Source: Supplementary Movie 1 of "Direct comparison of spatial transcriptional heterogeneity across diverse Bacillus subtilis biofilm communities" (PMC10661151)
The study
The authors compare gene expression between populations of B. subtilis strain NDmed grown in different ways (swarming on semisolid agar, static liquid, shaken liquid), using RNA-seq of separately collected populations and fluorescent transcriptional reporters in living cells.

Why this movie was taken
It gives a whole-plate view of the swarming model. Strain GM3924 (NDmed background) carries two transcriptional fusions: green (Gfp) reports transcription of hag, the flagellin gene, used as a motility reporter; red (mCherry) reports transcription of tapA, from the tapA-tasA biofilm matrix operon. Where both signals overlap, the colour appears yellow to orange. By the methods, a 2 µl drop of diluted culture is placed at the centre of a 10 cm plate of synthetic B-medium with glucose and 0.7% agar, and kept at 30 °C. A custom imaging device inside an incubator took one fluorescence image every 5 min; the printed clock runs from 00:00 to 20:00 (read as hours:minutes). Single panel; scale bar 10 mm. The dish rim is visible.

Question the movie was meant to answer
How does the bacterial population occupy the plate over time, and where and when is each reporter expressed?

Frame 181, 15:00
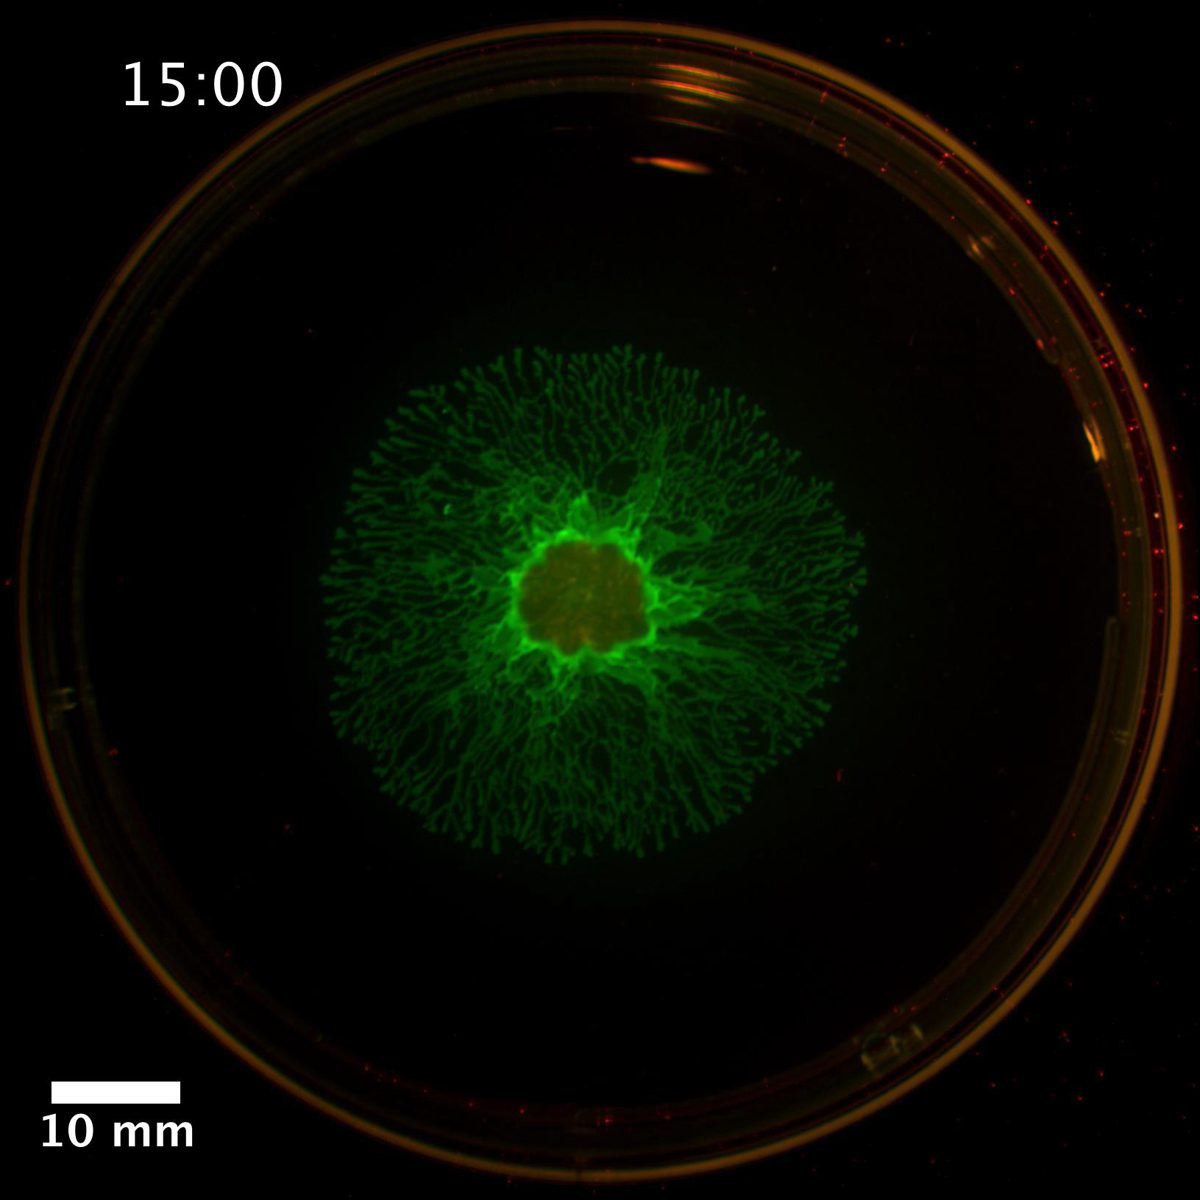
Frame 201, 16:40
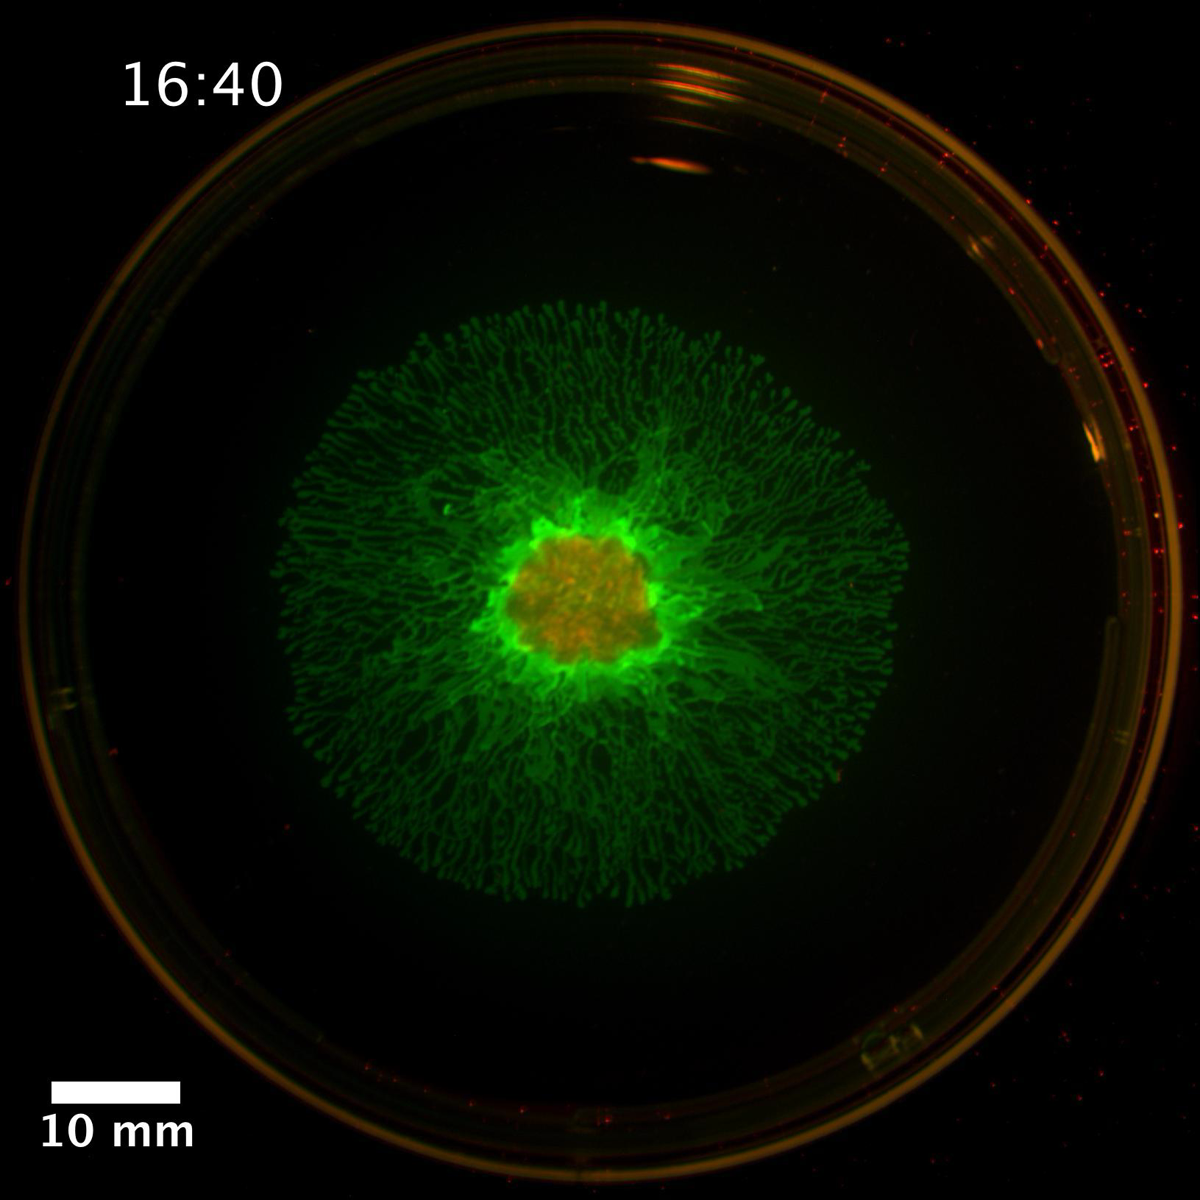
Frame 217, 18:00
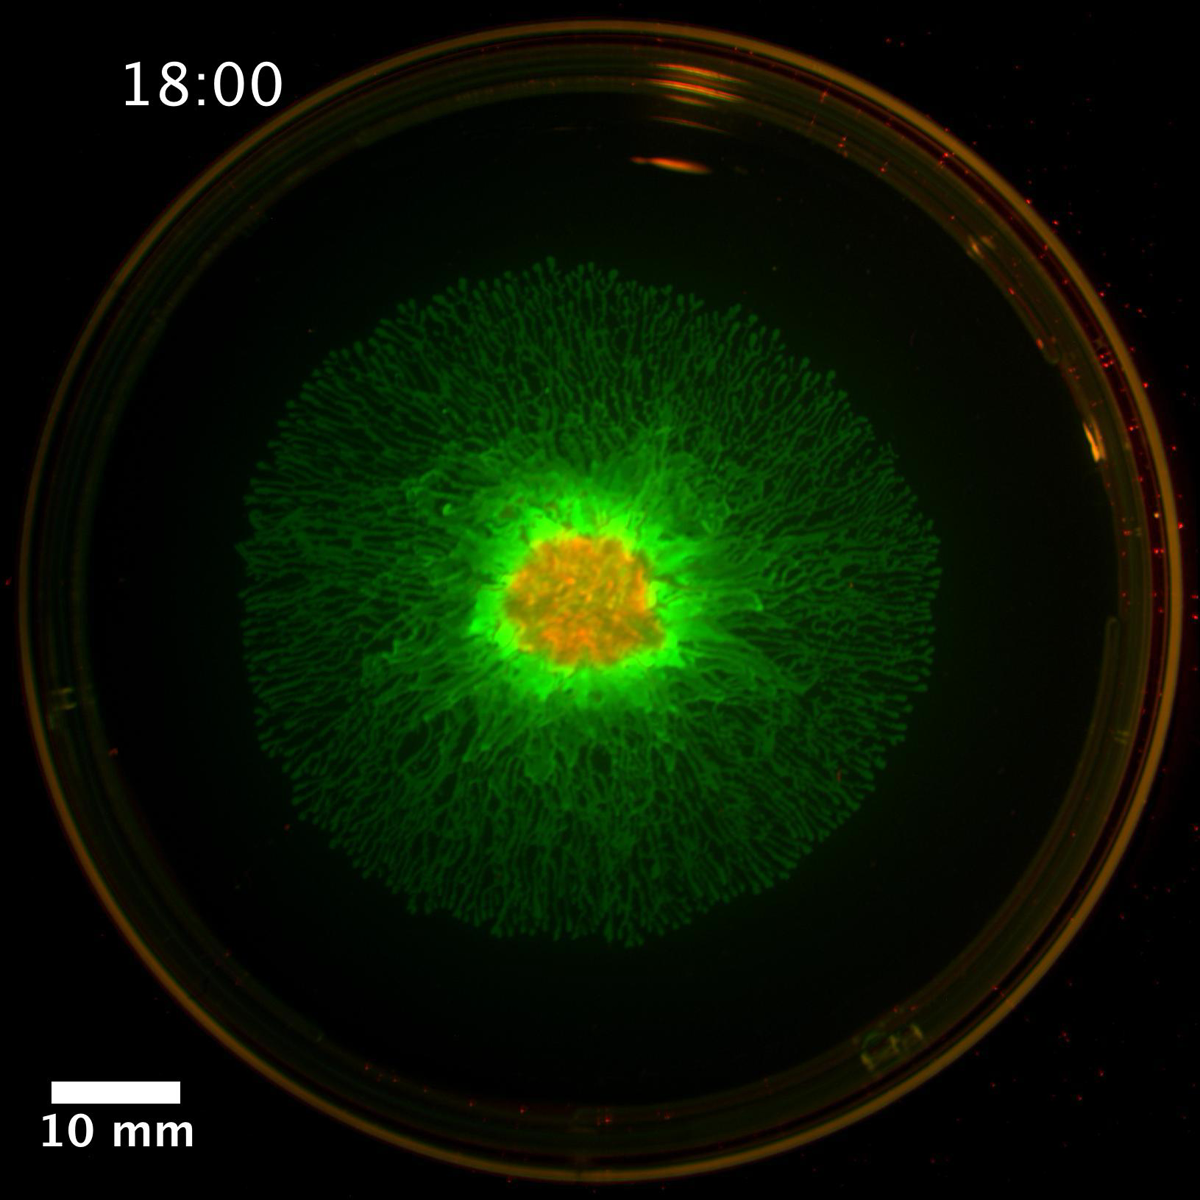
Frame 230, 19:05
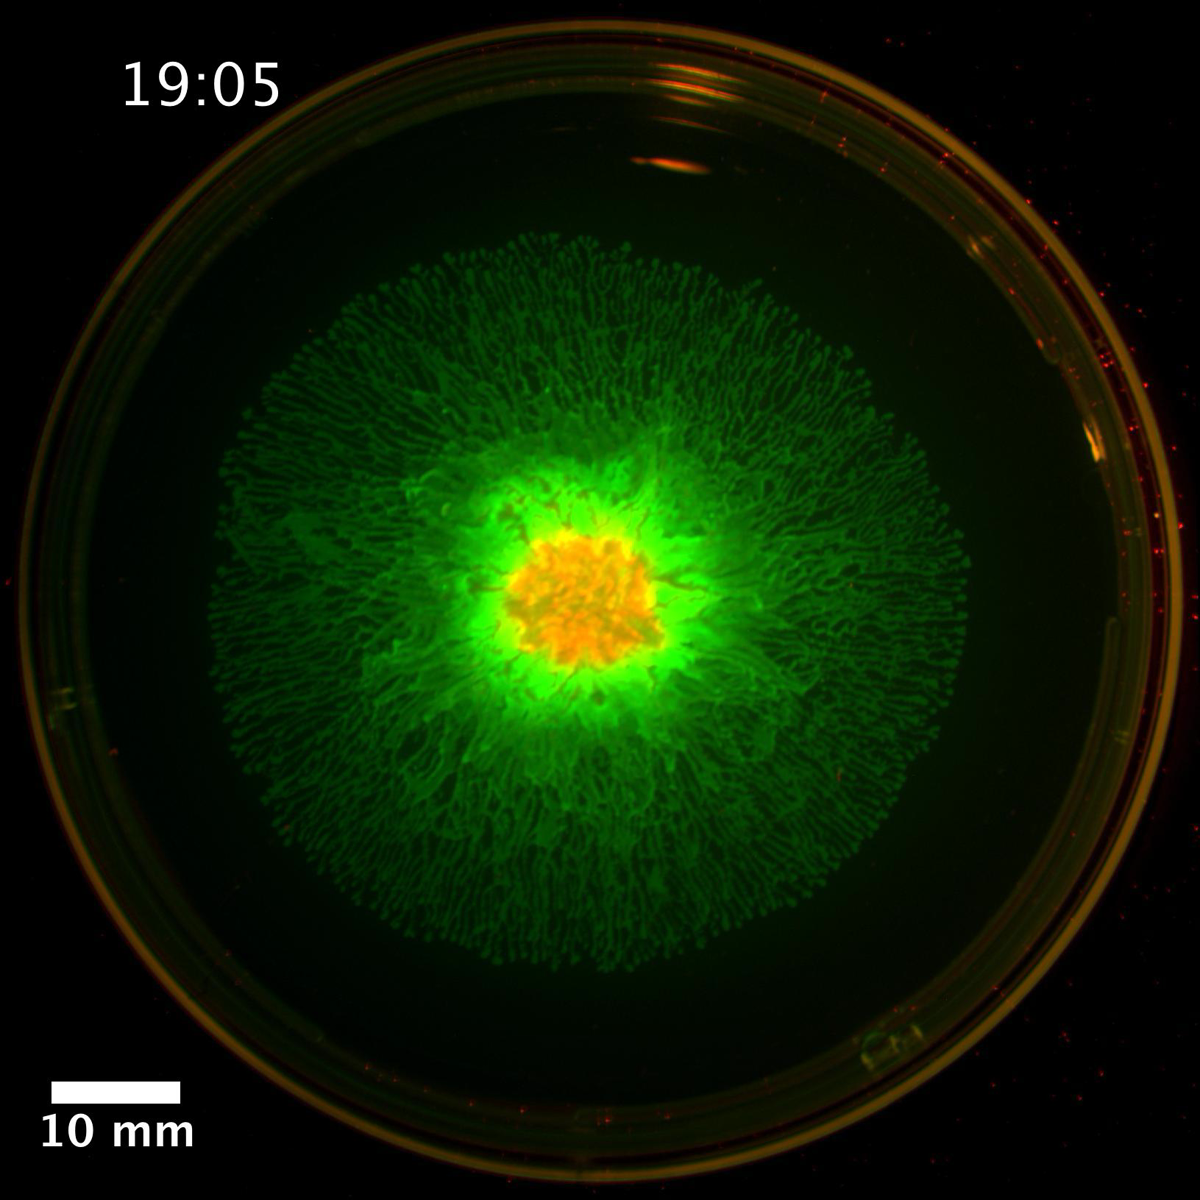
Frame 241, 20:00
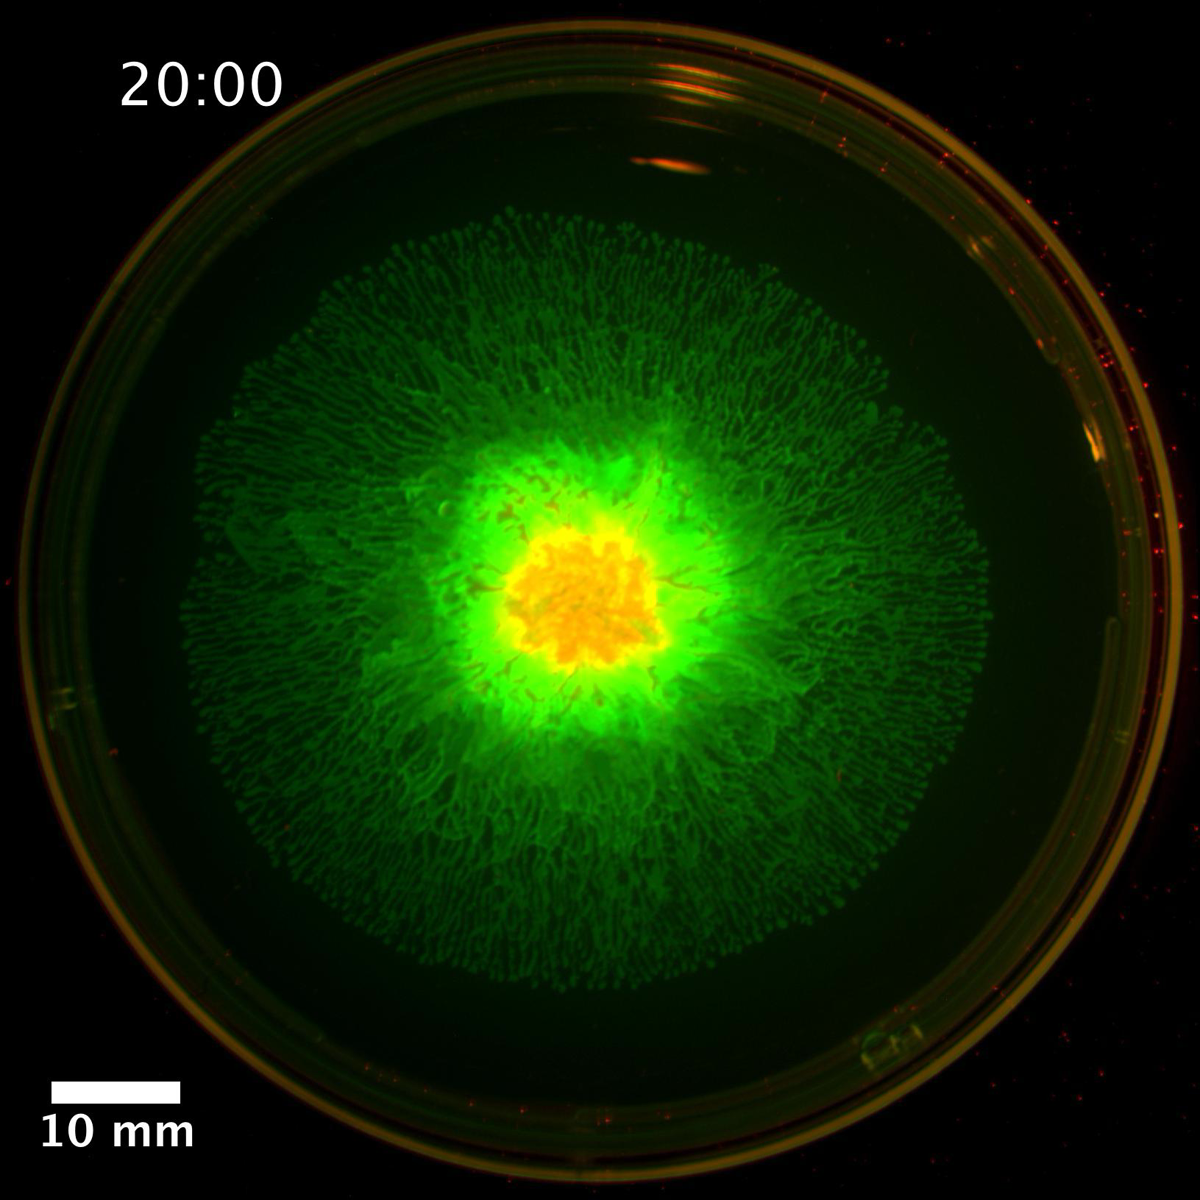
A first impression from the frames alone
Older dendrites and sheets invert from hag-bright to relatively hag-dim, leaving a branching vein-like pattern. Seen: from about 17:20 dim spots appear in the belt, then link into branching, mostly radial threads that keep their places to 20:00. Earlier analysis placed them on ground previously brighter than its surroundings, with slightly higher tapA-channel signal early on. The swarm's initial branching may thus be remembered as a later expression pattern, with the oldest cells leaving the motility programme first. Alternatives are wrinkles, furrows or liquid channels. The earlier argument against empty channels (their Gfp rises) is weak, because light scattered from very bright neighbours would raise it too. Spatial memory of swarm history in matrix patterning is not described in the background.

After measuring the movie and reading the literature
Old swarm branches reappear later as dim veins
In one filmed Bacillus swarm, ground first occupied by the early branches began brighter for a motility gene but hours later was dimmer than the filled-in gaps beside it, usually with more matrix-gene signal, and the reversal spread outward; whether gene activity or tissue thickness causes it is untested.

A dendritic swarm first lays down branches and later fills the gaps. Are the dim threads that appear near the core after 17:20 those first branches?

What cannot be settled comes first. There is no constitutive reporter, height section or single-cell view, so gene expression cannot be separated from thickness, and a second plate gives only a weak echo of the green reversal.

In this swarm the threads do lie on early branches. The plate is steady. Ground that is dim at 19:05 was brighter than its flanks in 91-98% of 44 pieces from 10:00 to 16:00, against rotated controls near zero, and was occupied about 34 minutes before its surroundings. Marking branches at 11:00 and looking forward, which avoids choosing late-dim pixels, gives branch/gap green of 75/52 at 15:00 and 205/226 at 19:20. Early and late maps are anticorrelated near the core in four of four quadrants and positively correlated farther out. The boundary moves outward in all four, at about 2.3 mm/h, and the reversal starts before saturation.

The claim that old cells leave the motility programme is not supported. Thread green keeps rising while the gaps overtake it; at most 2 of 44 pieces fell in any 40-minute interval. Motile cells gathering in gaps would look the same.

Evidence for a shift in state is moderate. At 19:00, 31 of 44 pieces were green-dim and red-bright, which bleed-through or empty channels would not give; 13 of 44 were not. The red/green excess is real in direction but its size changes with bleed and saturation handling. Age adds little beyond early brightness. In movie 3, tapA is higher on dendrite tracks in some fields but not others, and relief shows the tracks roughening before the gaps.

The paper's Supp. Fig. 14 shows the NDmed swarm with thick white veins branching from the core. This supports branch thickening, makes shielding of hag cells under matrix cells a stronger rival, and means the vein-like form itself is already pictured. The nearest earlier work describes multilayering from dendrite bases. What remains new is the branch/gap reversal in reporter brightness and its outward travel, shown in one swarm. It is a clear instance of a known maturation route, cause open.

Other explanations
1. Optical or vertical shielding by thick opaque tissue, with tapA cells over hag cells. FOR: the paper describes hag cells beneath matrix cells, thick white veins occur in its NDmed swarm photograph, and relief shows thick tracks. AGAINST: no direct evidence at the threads. About 25%, raised after opening Supp. Fig. 14; would still be branch-templated.

2. Motile hag-high cells gathering in gaps (movement, not switching). Fits steady thread rise with accelerating flanks. About 20% as main cause, compatible with the best explanation.

3. Empty grooves or liquid channels. AGAINST: formerly bright ground, still rising, red locally higher in 31/44, which scatter would not give. FOR: 13/44 at 19:00 are red-dim. Unlikely as the general cause (5%); not excluded for that minority.

4. Folds: relief shows granular tracks rather than single folds, but there is no height data. About 8%.

5. Artefacts: clipping rejected by onset before saturation, drift by a check, changing display scale by steady red rim over frames 181-241. Bleed-through or colour subsampling would make red follow green (inference), opposite to what is seen in the 31/44.

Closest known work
Nearest opened: PMC5296600 (passages): dendritic B. subtilis on B medium leaves quiescent stem cells, then multilayers from the dendrite base outward as fractal-like biofilm. Same branch-based maturation. Left as new: branch and gap ground swap order in hag brightness, and that boundary moves outward.

PMC10661151 (source; passages and figures opened): same movie, radial hag/tapA order, photographed thick veins; no registered branch-versus-gap comparison found.

PMC7963483 (passages): biofilm templated by earlier multilayer islands, tapA reporter; differs in needing kanamycin or a barrier.

PMC9200279 (passages): EPS producers nucleate stationary aggregates amid swarming cells; no branch history.

PMC10686836 (passages): radial space-time expression maps; not branch-scale.

PMC9486643 and PMC4403855: search results only, not opened.

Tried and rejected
Drift, clipping, rim brightness and bleed-through as causes. A true fall in thread green: only 2, 0 and 2 of 44 pieces. Age as an independent predictor: weak. Movie 3 as a clear replicate of green inversion: only 2-3% in 540-740, none at 440-540 and 815-1190. A single bleed-corrected ratio: dropped because it varies with method. Literature searches for this legacy pattern gave only related work.

